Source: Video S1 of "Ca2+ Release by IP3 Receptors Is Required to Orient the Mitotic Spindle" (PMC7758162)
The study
The authors use human embryonic kidney (HEK) cells to test whether IP3 receptors (IP3Rs), the channels that release calcium from the endoplasmic reticulum, play a part in mitosis. They compare wild-type (WT) cells with cells in which all three IP3R subtypes were disrupted by CRISPR/Cas9 (HEK-IP3R-KO).

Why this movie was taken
It is part of the first description of cell division in the two lines. Live cells are filmed in brightfield, with no fluorescent marker, so grey levels show only cell outlines and contrast. Two panels side by side: WT on the left, IP3R-KO on the right. Frames are 3 min apart; the printed clock is hr:min and runs from 00:00 to 03:57. Scale bars 20 µm.

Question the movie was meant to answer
How do cells with and without IP3Rs go through division, and how are the metaphase plate and the division placed relative to the surface the cells grow on?

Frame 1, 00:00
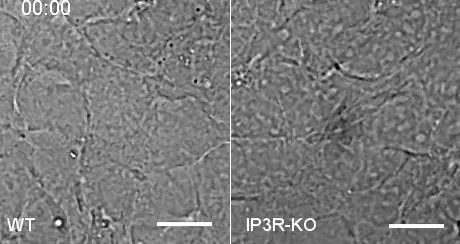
HEK cells grow as a flat, adherent epithelial-like sheet, and to divide each one must dismantle that flat shape. In cultured cells generally, CDK1 activation at mitotic entry loosens focal adhesions, while cortical actomyosin and osmotic swelling round the cell up. The spindle then gathers the chromosomes into a metaphase plate, and astral microtubules pulled by cortical dynein, guided by retained adhesions, usually hold the spindle parallel to the substrate so both daughters stay attached. IP3Rs release calcium from the ER, and calcium transients have long been proposed to help trigger mitotic entry, anaphase and cytokinesis. The knockout removes all three subtypes, so it tests whether any of these steps, or the orientation of the plate, needs that release; calcium itself is not reported here.

At the start, both lines look to be in interphase. The WT and IP3R-KO cells lie spread and closely packed, so thin that they barely refract light, and their borders show only as fine lines where neighbours meet or overlap. In the KO sheet, crossing ridges around a darker patch are probably overlapping cell margins. No cell in either panel is clearly rounded or carries a recognisable plate, though early prophase would be hard to exclude without a chromatin marker. Losing IP3Rs has evidently not prevented spreading or contact between cells.

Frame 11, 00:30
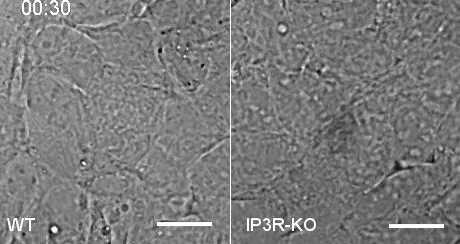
Both lines are still in interphase, and the half hour is spent remodelling contacts between neighbours, with no cell entering division. In the WT sheet, borders shift and redraw within minutes, as expected when actin-driven lamellipodia push under and over adjoining cells; rounded outlines with darker spots inside are probably intact nuclei with nucleoli, which argues against late prophase in those cells.

In the IP3R-KO sheet, a thin border where cells meet becomes a thicker, high-contrast ridge from about 00:15 and by 00:30 has a triangular junction. The neighbours there are probably raising or retracting their margins, by actomyosin tension or slight loosening of adhesion. Early mitotic retraction could look similar, but no cell beside it has rounded. Cells lacking IP3Rs thus still move their edges.

The dark KO patch stays fixed while nearby margins move, so it is probably optical rather than part of the overlap I described earlier.

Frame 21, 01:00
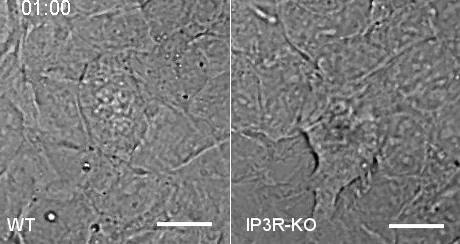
One cell in the centre of each sheet now appears to be entering mitosis: it is drawing in its margins and thickening. The WT cell starts first, its interior turning granular from about 00:39 while its neighbours keep their fine texture; the granules coarsen from 00:54, and by 01:00 they crowd its middle, bright and refractile, inside a tighter outline. Vesicles and organelles are probably being packed into a smaller, taller cell as its adhesions loosen and its cortex contracts.

The IP3R-KO cell shows its edges first. A thick, curved edge appears on one side by 00:54, while the ridge on the opposite side has moved inward and broken into folds; its interior coarsens clearly only by 01:00. That ridge, which I read as contact remodelling, may have been the first sign of this retraction.

Neither cell is fully round or shows a plate, so prophase or prometaphase is only a guess, and ordinary contraction remains possible. If this is mitotic rounding, its start does not require IP3Rs, though two cells cannot compare timing.

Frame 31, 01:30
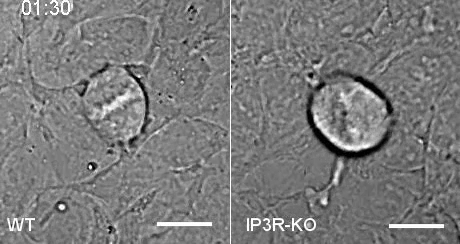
Both cells are now clearly in mitosis, so IP3Rs are not essential for rounding or for assembling a plate. The WT cell has gathered its chromosomes into a band by about 01:12–01:15 and turns it by about 30° within the plane of the sheet before steadying at about 01:27. Seeing the plate edge-on throughout means the spindle lies roughly parallel to the substrate, probably steadied by cortical dynein pulling on astral microtubules.

The IP3R-KO cell retracts faster and further, drawing its body out of a broad tail by 01:15 and leaving a thin, still-attached strand. A band-like plate appears at 01:09 and then keeps turning one way, through roughly 80° between 01:12 and 01:30, with the largest step at 01:21–01:24. It stays recognisably edge-on through 01:27, so this early motion is mainly rotation within the plane of the sheet, as the cell loses its stretched shape, rather than tilting. Only at 01:30 does the band lose crispness, with no separated chromosome masses or furrow, so the plate may now be starting to tilt, though defocus could do the same. The heavy refractile rim suggests a taller, less anchored cell than WT, which could loosen spindle orientation; one cell cannot establish that.

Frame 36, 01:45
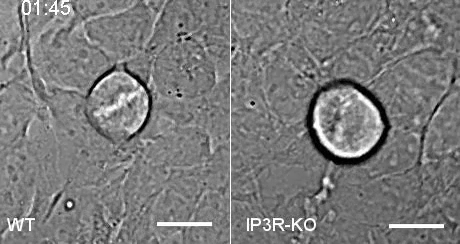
Neither cell has entered anaphase: no chromosome masses have separated and no furrow has formed. Both are probably still held by the spindle checkpoint, or are degrading securin and cyclin B while sister chromatids remain joined. The WT plate has stopped its earlier turn and stays edge-on, holding its direction to within about 10° since 01:27, so forces on its spindle now appear balanced. The WT cell itself goes on rounding, its refractile rim spreading round the upper side by 01:42, but it keeps pointed attachments at opposite ends. Such retained adhesions are known to guide cortical spindle-pulling in other cultured cells.

The IP3R-KO cell completes its rounding, with a thick rim all the way round by about 01:39, while its trailing retraction strand shrinks and becomes beaded. A streak inside it fades by 01:39 and only partly returns by 01:45. That fits a plate lying tilted or rocking out of the side-on view, but the cell's height blurs its interior, so tilt remains an inference.

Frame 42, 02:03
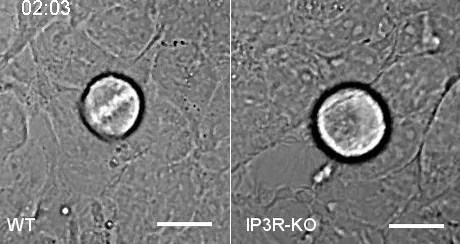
Both cells remain before any visible anaphase, with no separated chromosome masses and no furrow, about 50 min after each first showed a plate. The WT cell keeps its plate edge-on, rocking by only 10–15° within the plane of the sheet, while it nearly completes rounding: its pointed ends withdraw and the refractile rim almost closes around it by 02:03, remaining thin on one flank. The spindle axis therefore stays parallel to the substrate without the broad attachments I suggested might guide it, though retraction fibres too fine to see could still supply that cue.

The IP3R-KO cell is already spherical and shows no edge-on plate throughout. A broad, mottled, off-centre patch persists instead, which could be a plate seen nearly face-on, with the spindle pointing toward the substrate, or simply blurred organelles. The sharp line near its upper margin lines up with a neighbour's border outside at 01:54, so it is probably an overlapping edge rather than chromosomes. Its trailing strand shortens to a beaded remnant, consistent with continued loss of anchorage.

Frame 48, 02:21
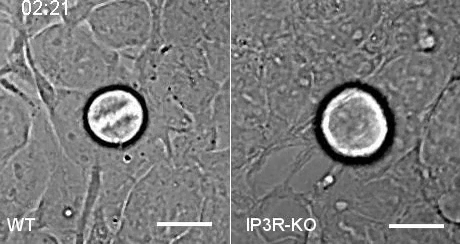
Both cells still appear to be held before anaphase, more than an hour after each first showed a plate, so the delay is not confined to the cell lacking IP3Rs. The spindle checkpoint could be waiting on unattached kinetochores, but brightfield cannot show this; light-induced stress also prolongs mitosis in other imaged human cells (PMC10620154). The WT cell keeps its plate edge-on with only a slight turn, while its refractile rim thickens and becomes more even by 02:21, as expected if cortical tension and internal pressure are making it taller. The dark stripes flanking the plate do not move steadily apart, so they are not evidence of chromatid separation.

The IP3R-KO cell stays spherical, with a mottled, roughly circular interior and no side-on band. That remains compatible with a plate facing the substrate, but blur from the cell's height could look the same. It is also much the larger cell, about 27 µm across its dark rim against 22 µm in WT, or nearly twice the volume if both are spheres. It may therefore carry extra chromosomes, a difference that need not stem from IP3R loss. Its trailing remnant shrinks to a small bead, while interphase neighbours redraw their margins across the smooth area beside it, probably spreading into space it vacated.

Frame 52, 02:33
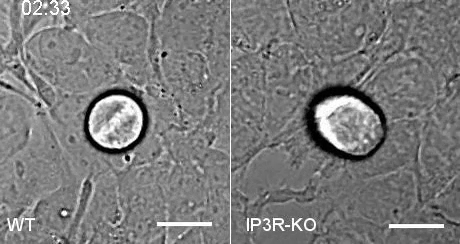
The IP3R-KO cell breaks its spherical symmetry first, probably as it leaves metaphase. It stays round to 02:30, its interior only growing coarser, then within 3 min becomes an oval with a thick refractile rim at one end and a thin rim at the other. That asymmetry suggests one end stands higher and the other lies flatter. It would fit anaphase elongation along a spindle tilted toward the substrate, with myosin beginning to constrict a cortex we see obliquely. A small notch in the thick rim could be an early furrow, but no separated chromosome masses are resolved, so polar blebbing or respreading without division remains possible.

The WT cell stays round, and its plate turns by only about 10–15° within the plane of the sheet by 02:30, so its spindle remains steady and parallel to the substrate. By 02:33 the band is broader and patchier, which could be slight tilt or the approach of anaphase; no chromatid separation is visible.

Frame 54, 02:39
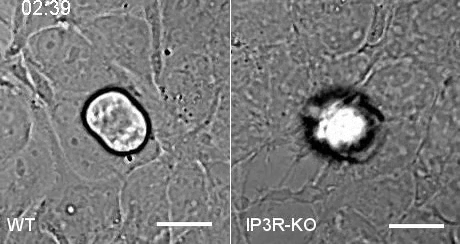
Both cells now appear to leave metaphase within minutes of each other, so anaphase onset does not seem to require IP3R calcium release. The WT cell loses its plate by 02:36 while still round, then by 02:39 lengthens at roughly right angles to where the plate lay, with its flanks flattening. Cohesin cleavage followed by spindle elongation would produce this, with RhoA-driven actomyosin probably beginning to tighten the equator. Its rim stays sharp and even, so both ends lie at similar height and division is proceeding parallel to the substrate; the chromatid masses themselves are not resolved.

The IP3R-KO cell changes faster. By 02:36 it is indented on opposite sides, between a tall, refractile lobe and a flatter one that partly overlap; by 02:39 an intensely bright mass sits over a faint crescent. This is probably furrowing with one daughter raised above the other, which strengthens the tilted-spindle reading. Defocus hides the furrow's completion, and vigorous blebbing could contribute to the ragged outline.

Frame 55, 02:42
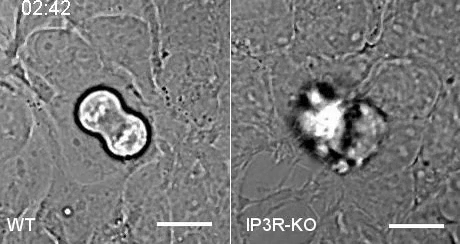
Both cells are now in cytokinesis, so forming a furrow does not require IP3R calcium release. The WT cell pinches from both flanks at once, going from an oval to a dumbbell within 3 min. The furrow lies across the axis of elongation, about where the plate stood, as expected if the spindle midzone activates RhoA to assemble an actomyosin ring there. Its two lobes match in size and rim sharpness, so both future daughters lie level. The smoother zone between their granular interiors is probably midzone microtubules excluding organelles.

The IP3R-KO cell's lobes shift sideways off each other: the faint crescent widens into a flatter, granular lobe, divided by a dark cleft from the bright, taller one. The raised daughter is probably tipping down beside its sister, which supports an oblique division. Rounded protrusions now stud its edge, probably blebs venting pressure where the cortex is weak. Whether the cleft is a complete furrow or overlap remains unresolved.

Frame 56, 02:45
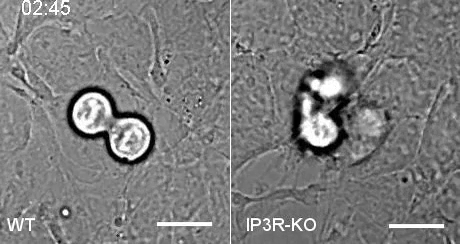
Furrow closure is nearly complete in the WT cell, whose dumbbell becomes two round, equal daughters joined only by a narrow neck within 3 min. The contractile ring has probably compacted the midzone microtubules toward a midbody; in other cells, ESCRT-III cuts this bridge much later, so abscission cannot be inferred. Both daughters remain level and still rounded, completing a division parallel to the substrate.

The IP3R-KO cell does not settle into two matched daughters. Its raised, refractile part reorganises into a compact round body and a blurred, probably higher one, joined along one margin by a narrow bright strip, while the flatter lobe loses most of its dark rim, probably because it is lowering and starting to spread. My simple picture of one raised daughter tipping beside its sister now looks incomplete. The third body could be a large bleb drawing cytoplasm out of the raised daughter, or a product of multipolar division; without a chromatin marker, neither can be confirmed.

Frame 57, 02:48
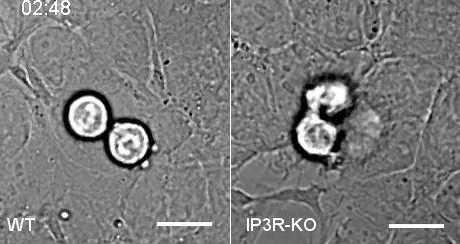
The WT cell has essentially finished ingression: its two equal daughters stay round and level, and a dark rim now runs between them where the neck was. A midbody bridge too thin to resolve probably still links them. Small bright beads at the outer pole of one daughter are probably polar blebs, which in other cells vent cortical pressure during cytokinesis.

In the IP3R-KO cell, the blurred upper body sharpens into a refractile lobe with some internal texture, probably because it is sinking toward the focal plane. A narrow bridge along one margin still joins it to the compact lower body, while a deep cleft separates the two elsewhere, as a one-sided furrow would. The flatter lobe loses its dark edge and becomes a faint granular patch, consistent with continued spreading. Its third-body partner persisting weakens a brief-bleb explanation and makes three products more plausible, but a large, slow bleb or a tilted two-way division remains possible without a chromatin marker.

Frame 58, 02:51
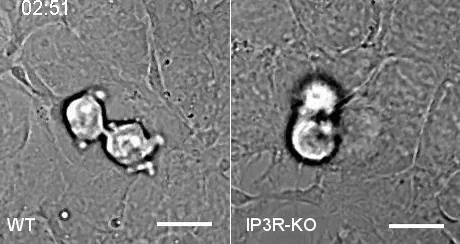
The WT daughters are starting to leave mitotic rounding. Their smooth circles become angular and their dark rims thin within 3 min, as expected if cortical tension drops and new adhesions begin to pull them flat. Blebs multiply at their outer ends and along their flanks, probably where pressure pushes membrane off a cortex being remodelled. A short bright bridge now links the pair, supporting the midbody connection I inferred; abscission has not visibly occurred.

The IP3R-KO cell is still reshaping. Its upper body becomes compact, with a hazy halo that suggests it has risen out of focus again, against the sinking I proposed. The lower body broadens while staying joined to it along one margin, and a bright knob, probably a bleb, bulges beside the cleft. The flat lobe has almost faded into the sheet, leaving only a faint granular disc. It formed one end of the dividing cell at 02:36, inside that cell's own rim, so it is probably a daughter nearest the substrate that has already respread, ahead of either WT daughter. The two bodies left beside it could then be two further products or one tall daughter squeezed into two lobes.

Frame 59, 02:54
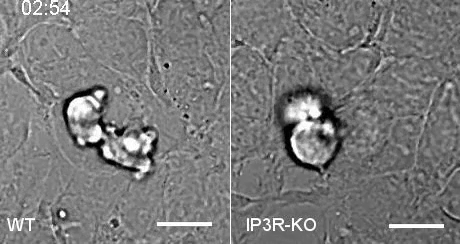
Both divisions are now in the vigorous blebbing phase of mitotic exit. The WT daughters lose their smooth outlines as blebs at their outer poles and flanks swell into broad lobes. They draw closer, so the bridge between them shortens to a contact zone and can no longer be told apart from overlap. Both keep sharp edges, so they remain level on the substrate.

In the IP3R-KO cell, the margin that joined the two refractile bodies is now indented, but they stay in close contact, so whether a furrow has closed between them cannot be told. The lower body draws out a pointed tip at its far end, probably a new or retained adhesion that starts its respreading. The upper body slides sideways, turns lumpy and stays hazy, so it is probably blebbing, perched higher and poorly attached. The flat lobe is now barely distinguishable, as a low, respread daughter would be. Two outcomes remain open: three daughters, or a two-way oblique division in which the raised daughter is still pinched into two lobes.

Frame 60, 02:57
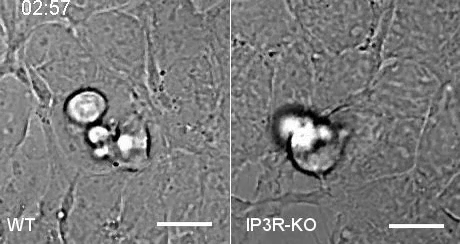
Mitotic exit has become uneven between the WT sisters. One daughter pulls in its blebs within 3 min and becomes a smooth, sharply rimmed oval, as expected when actin and myosin reassemble under bleb membrane and haul it back. Its sister does the opposite: its outer part thins to a faint sheet bounded by a dark arc, probably the start of respreading, while bright knobs, probably blebs, stay crowded near the contact. The link between them is now hidden among these knobs, so abscission cannot be judged.

In the IP3R-KO cell, the hazy, taller body moves over the lower one, and its bright lobes now cover much of the lower body's upper edge, so their connection cannot be judged either. The lower body dims and loses rim contrast on one flank while keeping its pointed tip, consistent with flattening from a retained adhesion. The dark strand running from the upper body follows a neighbour's border already visible beside the cell before it divided, so it is probably not a new attachment. The stacked arrangement still favours an oblique division, whether it made two products or three.

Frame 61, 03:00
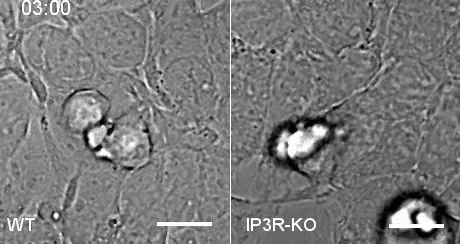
Mitotic exit now brings both WT sisters down together, while the IP3R-KO products diverge. The WT daughter that was a smooth, tall oval loses most of its thick rim within 3 min, so the unevenness I noted was only a short lag. Its sister fills out into a broad, granular, thin-edged cell. Both are probably lowering cortical tension and rebuilding adhesions side by side, although bright blebs persist at their contact and hide any bridge.

In the KO cell, the lower body flattens until what remains visible nearly matches the sheet, tapering toward the neighbours' border. The upper one stays compact and strongly refractile, with small blebs round it, probably because it is perched on its relatives with little substrate to grip. The lower body dims while the upper one does not swell, so it is probably respreading rather than being drawn into the upper body. That makes three products somewhat more likely, though the overlap hides part of it.

A second tall, refractile KO cell appears at the field's edge within one interval, too abruptly for ordinary rounding; it probably drifted in, loosely attached or detached.

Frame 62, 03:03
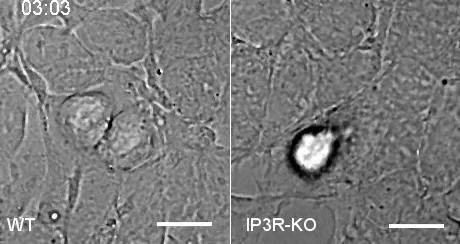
The WT sisters have now nearly flattened back into the sheet, still level with each other, as falling cortical tension and renewed adhesion would allow. Their thick rims have gone, and the bright blebs at their contact have been pulled back within 3 min, leaving two broad, granular cells against a thin, straight border. A tiny bright spot on that border could be the midbody, but it could equally be a last bleb, so abscission remains unknown.

The raised IP3R-KO body stays tall. It gathers its lobes into one compact, heavily rimmed cell, probably as actomyosin retracts its blebs, with a small bright knob beside one corner. It has shifted over the place where the lower body lay, whose outline and pointed tip are no longer distinct. The raised cell is about 16 µm across its dark rim against 27 µm before division, so if round it holds only about a quarter of the parent's volume; each WT daughter measured the same way held nearly half. The rest must lie in the flattened products, so either division was unequal or it made more than two. Both fit an oblique, abnormal division, and without a chromatin marker they cannot be separated.

The second refractile KO cell has vanished within one interval, supporting a loose, drifting cell.

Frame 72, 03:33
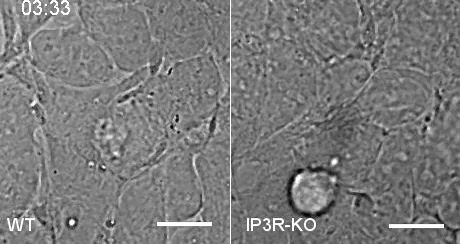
The WT sisters finish mitotic exit together, while the raised IP3R-KO daughter lags and remains round. The WT pair sinks into the sheet: the border between them is still visible at 03:09, with small bright spots beside it that could be a midbody or last blebs, and both outlines fade by about 03:18–03:21. Their rounded, granular outlines show again side by side at 03:24–03:30 without regaining a thick rim, probably a slight recontraction or focus change rather than renewed rounding. A coarse granular patch persists where one sister lay, probably its nucleus and crowded organelles. No bridge is resolved, so abscission remains unknown.

The raised KO daughter moves roughly 15 µm away from the neighbours' ridge, suggesting weak attachment, though neighbours could also be pushing it. Its rim thins, and its glare gives way to a broader, textured interior, so it is probably lowering slowly. A bleb at one corner by 03:12 is gone by 03:24, and the cell turns oval, then round again, as expected of a still-active cortex. It stays only about 15–18 µm wide, so it has not gathered in its relatives, which are no longer distinguishable and have probably flattened. A thin line beside it from about 03:18 could be a new attachment or a neighbour's edge.

The delay fits an oblique division, but one cell cannot link it to IP3R loss.

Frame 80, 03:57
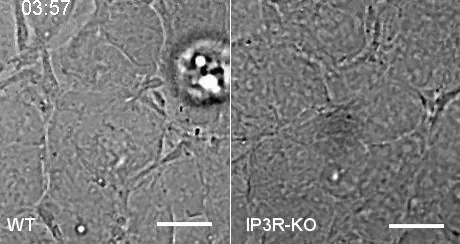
The lagging IP3R-KO daughter finally respreads, so its adhesion was delayed rather than lost. By 03:36 the round cell is drawn into a teardrop, its tip pointing toward the neighbours' ridge, probably where a new adhesion grips and pulls. The thick rim is essentially gone by 03:39, leaving a thin disc with a granular centre by 03:42 that fades into the sheet by 03:57. Its rim had been thinning for half an hour, but the last step takes only one or two intervals once the tip forms, which suggests that finding a foothold, rather than the ability to flatten, was limiting. Integrin-based adhesion followed by actin-driven spreading would explain it without IP3R calcium release. A small bright bead stays behind to the end where the cell had been, too long-lived for a bleb; it could be a midbody remnant or a shed fragment.

The WT daughters stay flat, and the granular patch over one of them gradually fades. The KO daughter loses its rim about 35 min later than the WT pair, as an oblique division could cause, but a single division per line cannot tie that to IP3R loss.

A large, refractile cell with very bright contents enters the WT field within 3 min, probably drifting and perhaps dying, so loose cells are not peculiar to the knockout.

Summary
To divide, a flat HEK cell loosens its adhesions, rounds up, aligns its chromosomes on a spindle, pinches in two and respreads. Both lines begin as flat interphase sheets; the WT cell's interior turns granular from about 00:39 and both cells are retracting by 01:00. The WT cell shows an edge-on plate from about 01:12–01:15 until 02:33, turning about 30° in the plane of the sheet and then holding steady, so its spindle lies roughly parallel to the substrate. It elongates at 02:39, furrows symmetrically at 02:42 and forms two equal, level daughters by 02:45. These bleb, lose their rims by 03:03 and are flat by about 03:21.

The IP3R-KO cell is larger, about 27 µm across when round against 22 µm. Its band-like plate appears at 01:09, turns through roughly 80° in the plane of the sheet by 01:30 and then is lost from side view, probably as it tilts. The cell stays round until 02:30, then distorts and splits at 02:33–02:42 into overlapping lobes at different heights, blebbing heavily. A flat lobe respreads by about 02:54 and a second body fades by 03:03, while a raised one, holding only about a quarter of the parent's volume if round, stays tall until 03:36–03:39. This was an oblique division, probably unequal or three-way. Abscission was not visible in either line.

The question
The movie answers partly. Both cells round, spend over 80 min between first plate and division, and divide at nearly the same time, so IP3Rs are not strictly required for division to proceed. Orientation differs: the WT plate stands perpendicular to the substrate and its daughters separate side by side (02:03, 02:42), whereas the KO cell shows no edge-on plate at 02:03 and its lobes overlap at different heights (02:42, 02:57). The KO plate was therefore probably tilted. The WT placement is clear; the KO placement is inferred through blur, without a chromatin marker or z-stack. In the study's companion movie with labelled chromatin, one KO cell keeps an edge-on plate, whereas another with a misaligned spindle shows only a mottled disc in brightfield, as here; tilt is thus possible but not inevitable without IP3Rs. One cell per line, of different size, cannot establish that IP3R loss caused the difference.

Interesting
1. The KO plate first rotates in the plane of the sheet while the cell pulls in its tail, and leaves side view only as rounding finishes (01:30–01:39; WT rounds at about 02:03). Losing anchorage could free the spindle to tilt, but in HeLa cells strong adhesion tilts it more and weak adhesion less (PMC4949487), so the direction is open. Low confidence. Label membrane, paxillin and chromatin, image in three dimensions on graded fibronectin, and re-express an IP3R.

2. The KO cell has nearly twice the WT cell's volume and may give three products. It could be tetraploid; such cells can divide multipolarly (PMC3208627). That would explain the untidy division without any direct role for IP3Rs. Moderate confidence in the size, low in the cause. Sort both lines by DNA content, label centrosomes and chromatin, and compare cells of matched size.

3. The KO cell blebs during furrowing (02:42), whereas the WT cell stays smooth until about 02:48, and the raised KO daughter loses its rim about 35 min after the WT pair but quickly once it forms a teardrop at 03:36. A raised cell may lack support and then wait for a foothold. Moderate confidence in the timing. Image myosin II and paxillin, and compare lag with daughter height in WT cells whose spindles are tilted experimentally, for example by LGN disruption.

